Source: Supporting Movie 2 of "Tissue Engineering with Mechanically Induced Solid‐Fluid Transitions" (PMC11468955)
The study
The authors mould small tissues made of a collagen type I gel core covered by a sheet of MDCK II epithelial cells (dog kidney line), then cut, carve, join or locally ablate them and follow what happens to the cells and the tissue shape.

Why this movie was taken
It belongs to the microsurgery experiments. A tissue moulded as a square prism was cut in half with a fine-wire cautery device, which leaves bare collagen gel at the cut face. The living cells carry H2B-eGFP (nuclei) and mCherry-actin (F-actin) and were filmed by light-sheet microscopy. In the colour panel nuclei are shown in blue and F-actin in green. The upper panel is greyscale and appears to show the nuclei alone; the lower panel appears to be the colour merge of the upper part of the same field. The collagen gel is not visibly displayed. There are 27 frames, about 30 min apart; the printed clock runs from 1 h to 14 h, and its zero point is not stated. Scale bar 100 µm.

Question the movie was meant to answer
What do the epithelial cells do near a freshly cut tissue surface over the following hours?

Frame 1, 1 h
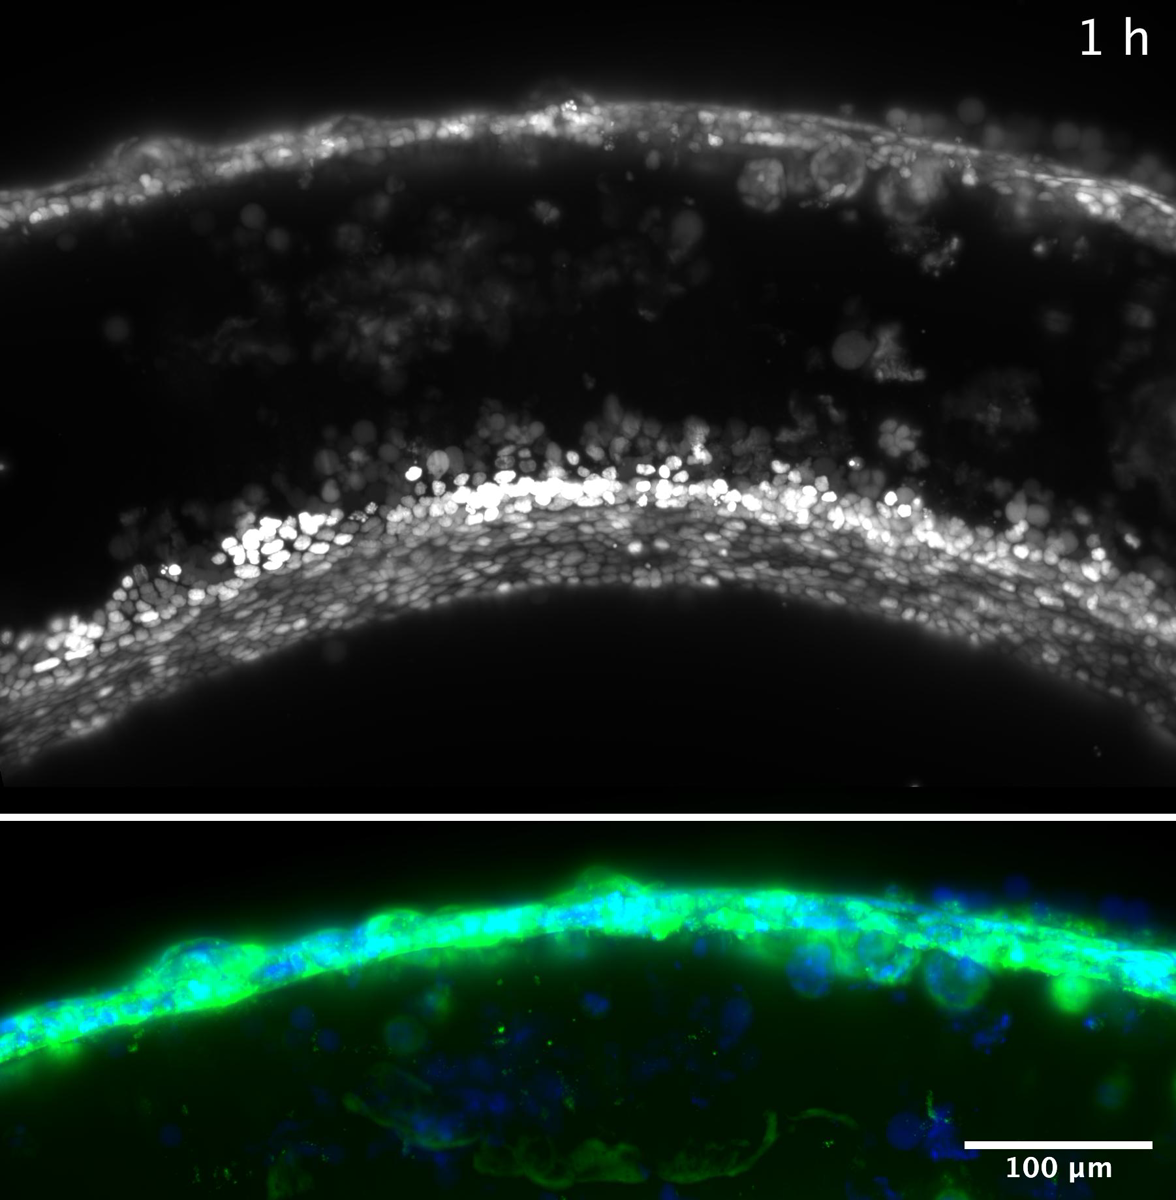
The system is an engineered tissue: an MDCK II epithelium wrapped around a collagen I core. In such sheets, cadherin junctions coupled to cortical actin bind cells to their neighbours, integrins anchor their bases to matrix, and contacts on all sides restrain migration. Cautery removes neighbours and exposes bare collagen, an adhesive free surface. The experiment asks whether the surviving cells spread and migrate over it, and what happens to the damaged ones. H2B-eGFP marks chromatin, hence cell positions, divisions and nuclear condensation; mCherry-actin reports the cytoskeleton.

At 1 h the tissue is injured and the wound still open. Two cell bands flank a zone almost free of organised nuclei, about 150–200 µm wide, which is probably the exposed gel, although the collagen itself is unseen. The lower band holds densely packed, elongated nuclei, but its margin facing the gap carries very bright, compact, rounded and loosely attached ones. These are probably condensed nuclei of heat-damaged cells, though rounding or piling up of live cells could look similar. Faint nuclei and actin scraps in the gap suggest cell remnants. The upper band keeps continuous, strong F-actin, with rounded clusters bulging from it. Actin in the lower band is not shown, so its leading-edge machinery cannot be judged.

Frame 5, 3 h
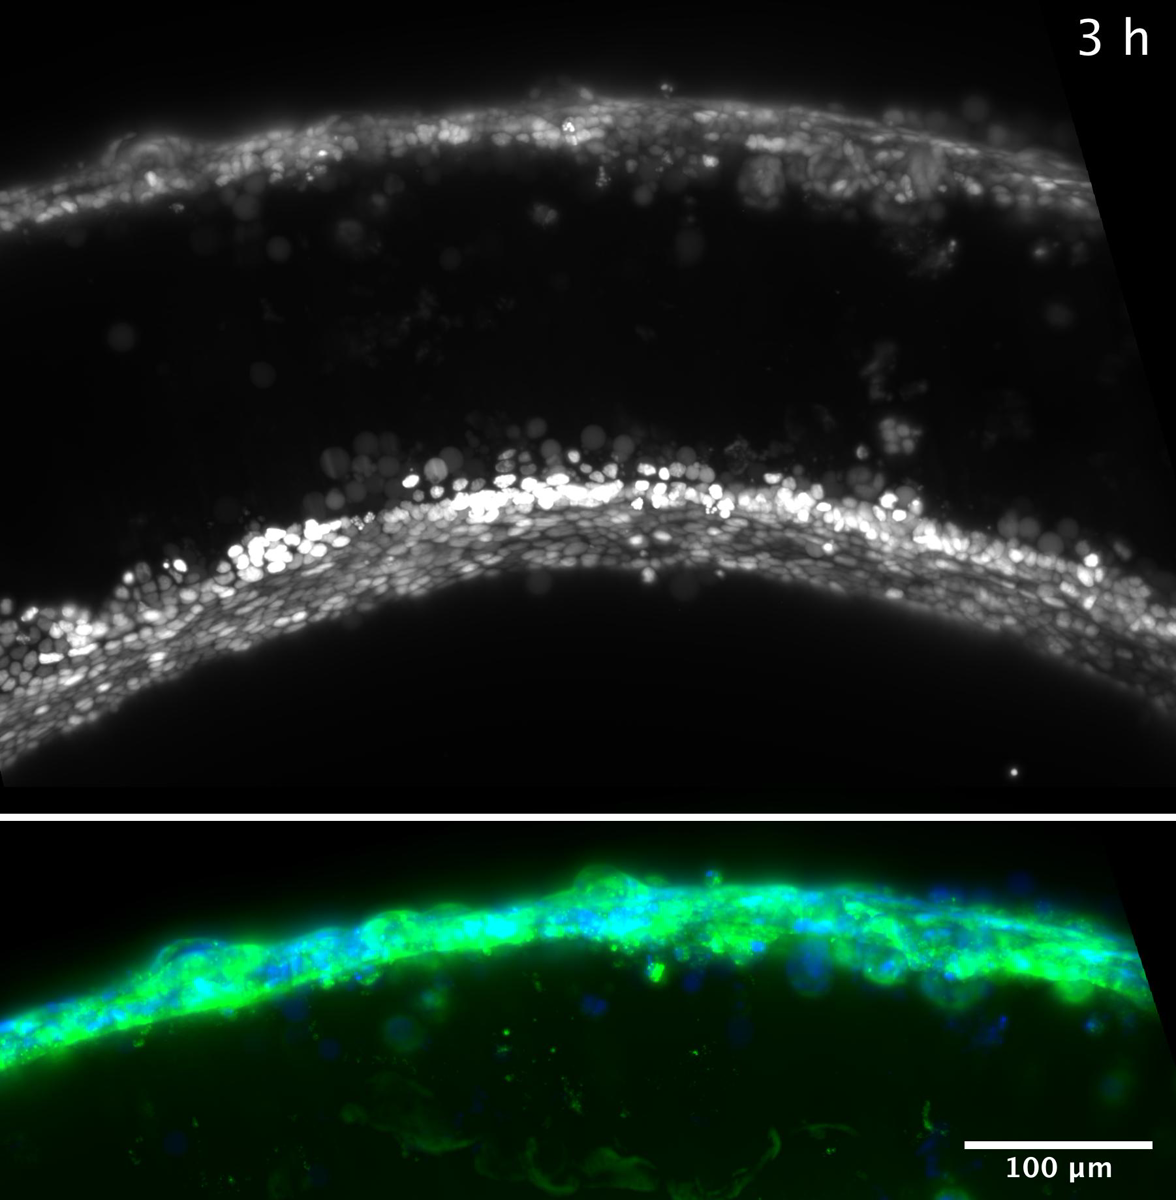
The upper epithelium has begun to expand into the wound zone, while the lower margin stays put. From about 2 h, nuclei and F-actin appear beyond the upper band's inner edge, most clearly at and just right of its middle. By 3 h this stretch is ragged and about 5–15 µm further in, partly surrounding the rounded clusters, while the rest of the edge has hardly moved. Cells there are probably attaching to collagen through integrins and pushing forward by actin polymerisation, keeping contact with followers. Cells shifting into the light sheet, or relaxation of the sheet, could contribute, and no lamellipodia are resolved. One compact, F-actin-bright body with nuclear specks beside it leads this stretch, so at least one cell at the front is probably dying or detached.

Along the lower margin, most of the very bright, compact nuclei hold their places and shape, which fits dead or inactive cells better than migrating ones, without proving death. They may hinder the live cells behind them. On the band's far face, away from the cut, one nucleus comes to sit outside the nuclear row by 2 h, probably an extruded cell. Faint nuclear remnants in the gap fade steadily, probably through release or breakdown, though bleaching or loss of focus could add to it. The wound remains largely open.

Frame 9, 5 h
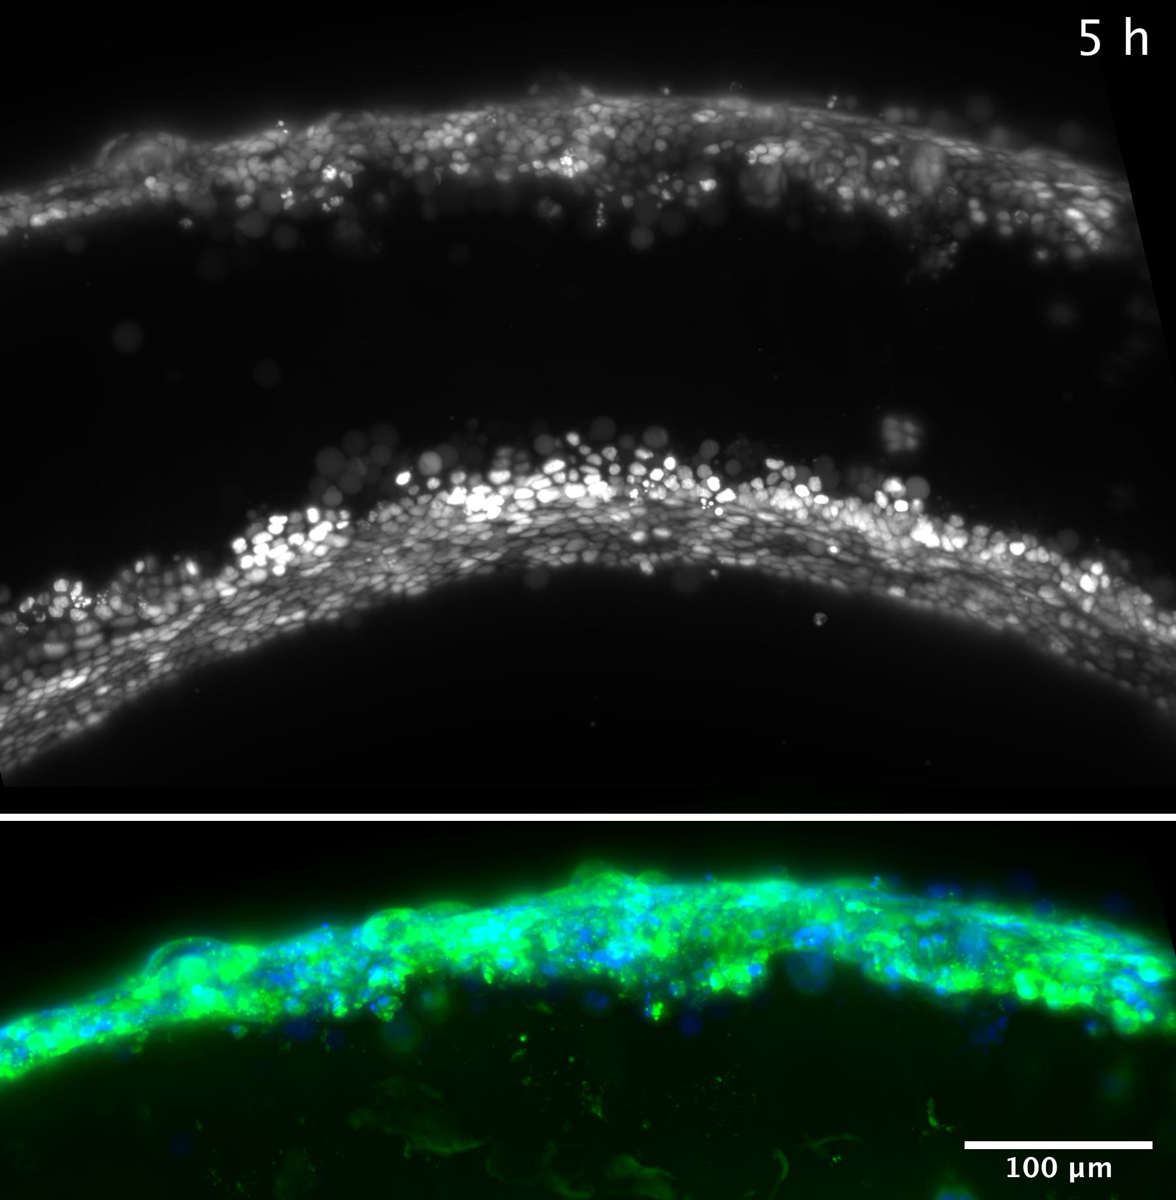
The upper epithelium is now advancing along most of its cut edge rather than only near its middle. From about 4 h the left-centre portion joins in, and by 5 h the fastest parts of the front are roughly 15–20 µm further into the gap; the far left has hardly moved. MDCK cells double in most of a day, so this is probably mainly spreading and migration. The fastest stretches gain about 8–9 µm/h, within the 4–11 µm/h reported for the edges of MDCK sheets released from a stencil (PMC4831833). The added region has roundish, separately resolved nuclei among F-actin-rich cells that stay connected to the band, which favours a cohesive sheet, perhaps steered by actin-rich lobes at its edge. The front lags around one rounded cluster, which may be an obstacle.

The lower margin, fixed until now, is loosening: its bright row breaks into separate rounded nuclei, the outermost about 10 µm further out. Live cells may be pushing from behind, or damaged cells detaching. Small bright fragments among them suggest some are dying. Most faint nuclear remnants in the gap have vanished.

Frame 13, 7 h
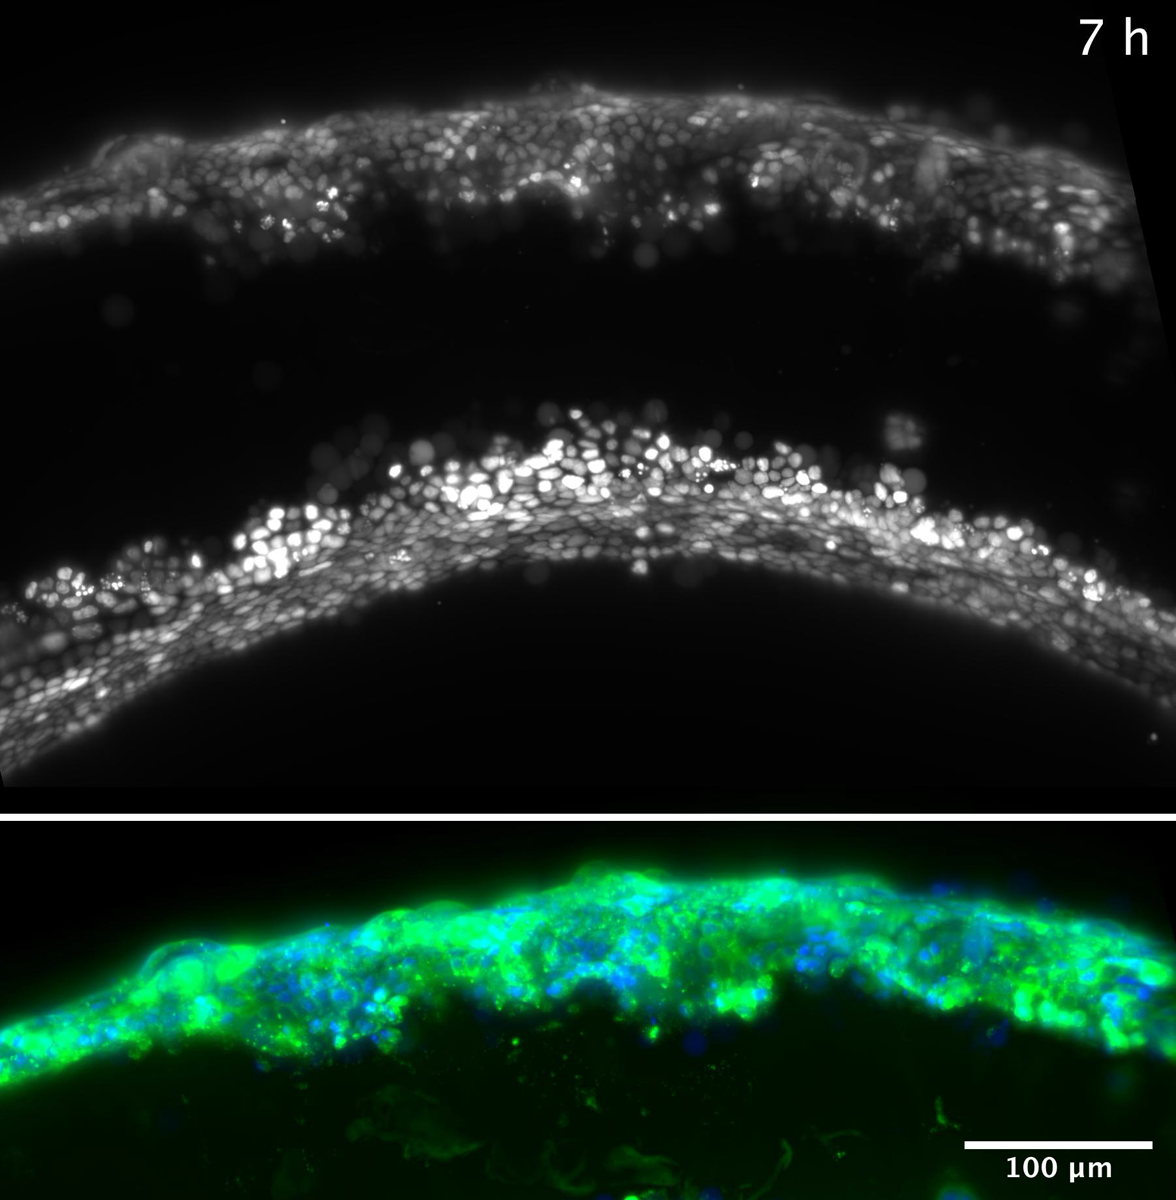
Both cut margins are now extending into the wound, and the lower one has become clearly mobile. Its bright nuclei have loosened from a tight row into a layer several nuclei deep along the middle stretch, with the outermost about 15 µm further out. Many are intact, separate ovals, so I would weaken the earlier dead-or-inactive reading: a good share are probably living cells released from crowding. Passive displacement by cells behind remains possible, and clusters of tiny fragments suggest that others are dying.

The upper epithelium keeps advancing unevenly, by roughly 10–20 µm in its left-centre and right lobes, leaving bays between them. Nuclei behind the front look more spread out while F-actin stays continuous, which fits a cohesive sheet thinning as it covers new surface, though shifts in focus could add to this.

Deeper in the lower band, one nucleus brightens, then breaks into several specks, probably apoptosis. The band's far side barely moves, arguing against whole-tissue drift.

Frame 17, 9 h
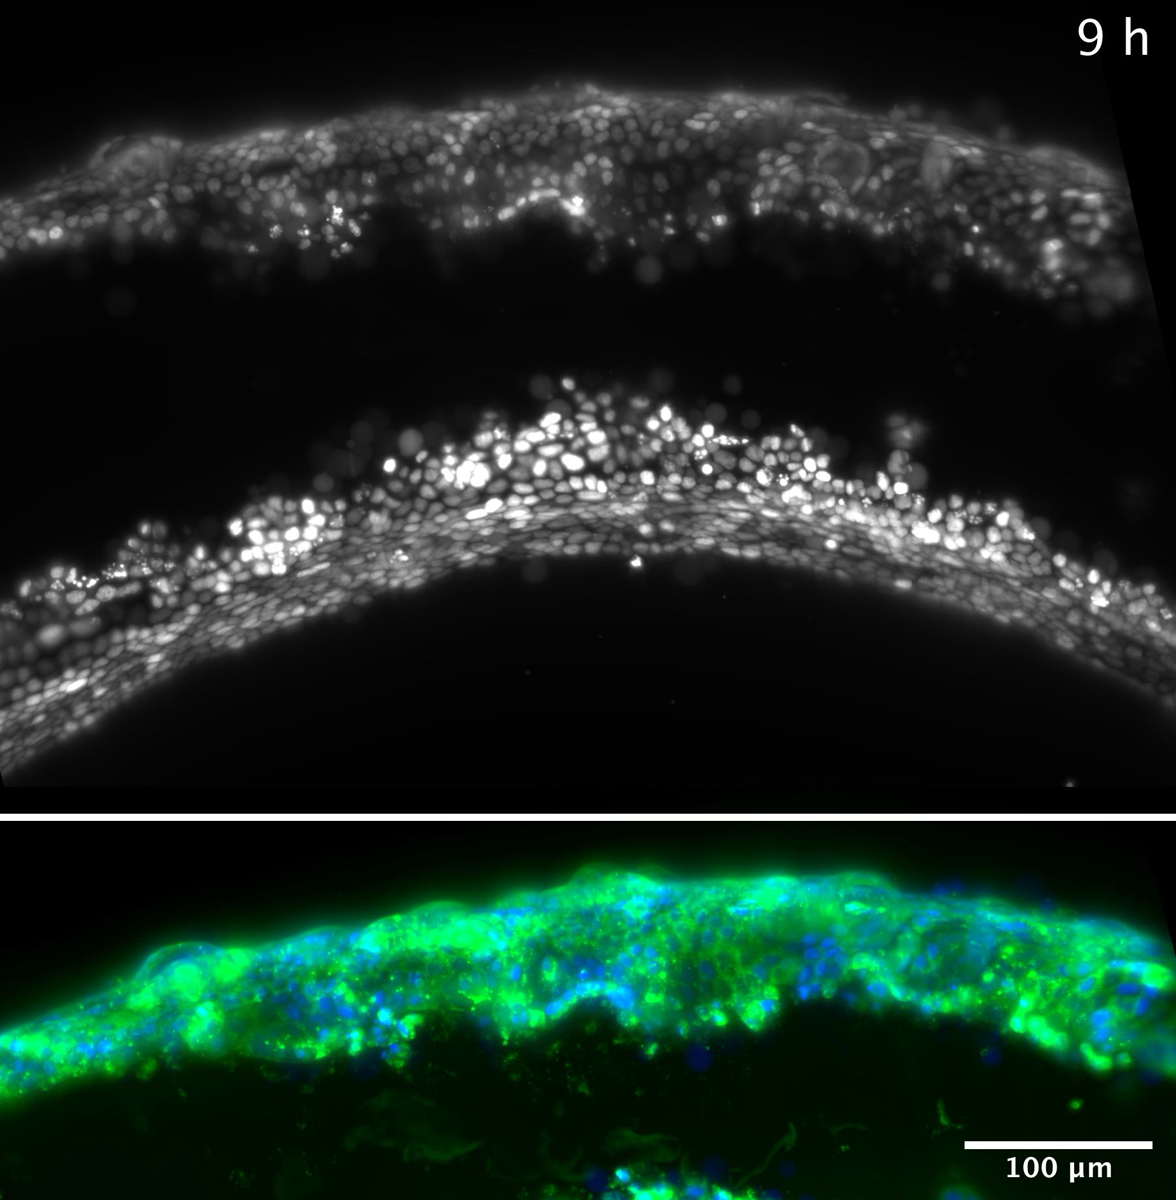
The lower epithelium has caught up with the upper one. Its middle stretch moves about 13–15 µm further into the wound, as fast as the middle of the upper front, while the rest of the upper front gains about 5–10 µm. The lower nuclei begin to space out and some enlarge, as expected if crowded cells flatten and spread. F-actin-rich cells from this margin now enter the merge view, so at least some of those nuclei belong to cells with a cytoskeleton. That further weakens my original reading of them as dead.

A chain of nuclear fragments moves about 14 µm outward with the lower front, so dying cells are probably carried by living neighbours rather than blocking them. New specks appear along this margin. On the band's far face, the nucleus that already sat outside the row shrinks and brightens abruptly without moving away, which fits a previously extruded cell now dying.

In the upper epithelium, about five bright, elongated nuclei line up along a concave bay that advances about 13 µm without losing its arc. A continuous F-actin rim runs along their gap side and spans several cells. In MDCK gaps, such bays carry contractile actomyosin cables and advance faster than lobes (PMC4510701), so a shared cable probably aligns these nuclei; without a myosin marker its tension is a guess. An obstacle holding the bay back is unlikely, since it keeps pace with the front.

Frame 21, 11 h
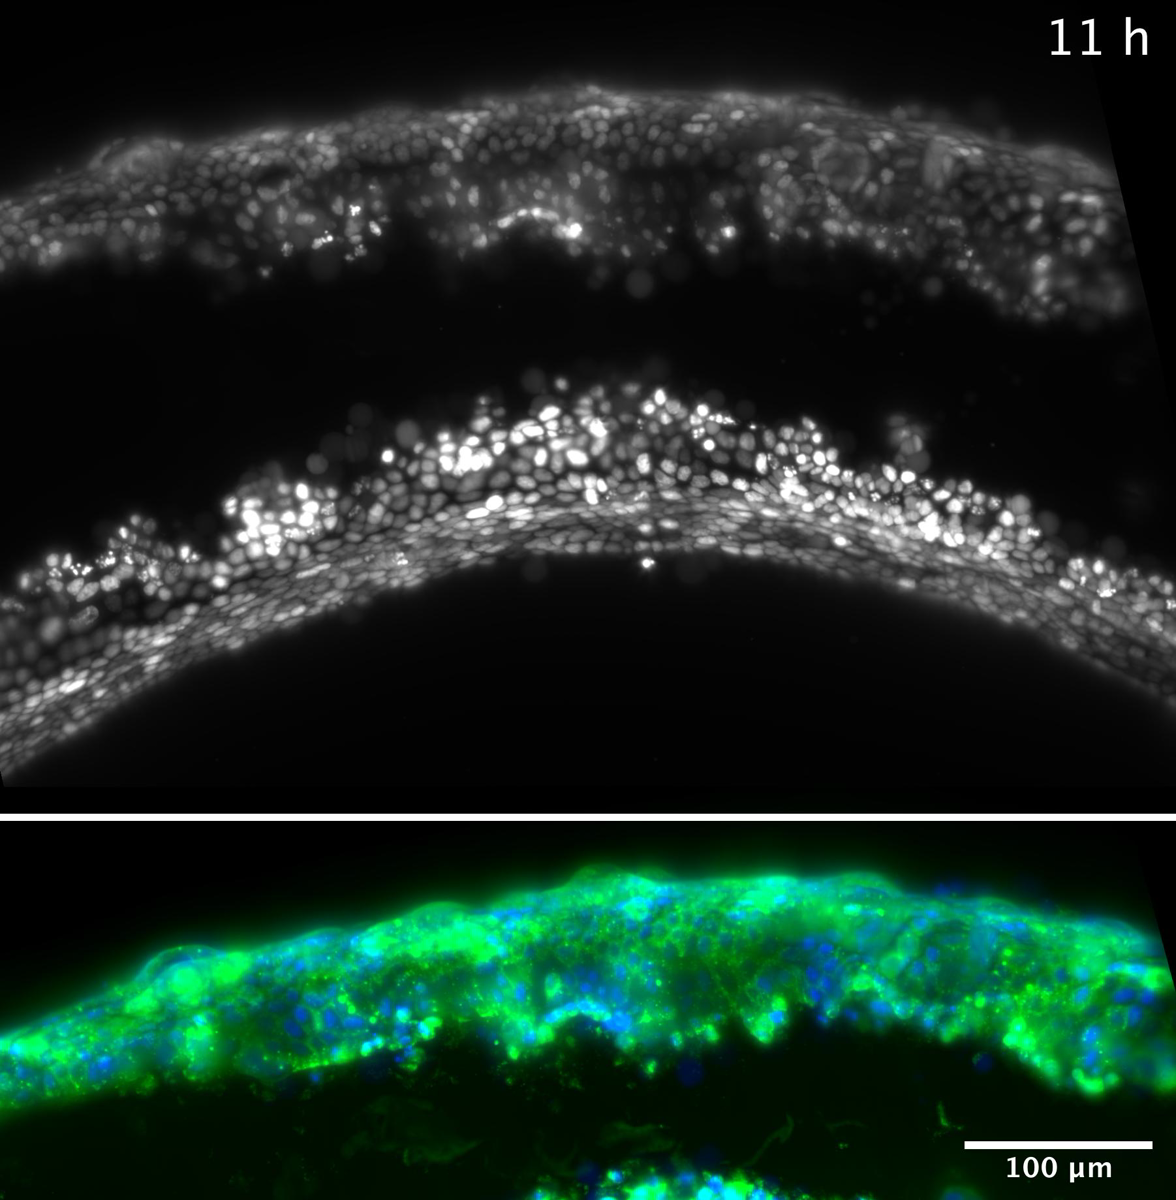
The wound is still closing from both sides. The upper epithelium keeps its pace, gaining about 5–15 µm along its whole edge, while the tip of the lower one slows. The bay marked by bright, aligned nuclei moves roughly 10 µm into the gap while keeping its arc and its F-actin rim. The far left margin, a late starter, also gains several micrometres. Behind the middle of the front, F-actin outlines a honeycomb of cells, which fits a sheet advancing with its junctions intact. A thin actin line now follows part of the left-centre edge. It could be a second contractile cable spanning several cells, which would help straighten the front, but an in-focus cell border could look similar.

In the lower epithelium, several clusters and nuclear fragments move about 10 µm outward, while the outermost tip barely advances. A wider stretch of F-actin-rich cells enters the merge view, further evidence of a living front. Fragments persist along this margin, so clearance of dying cells is probably slower than migration.

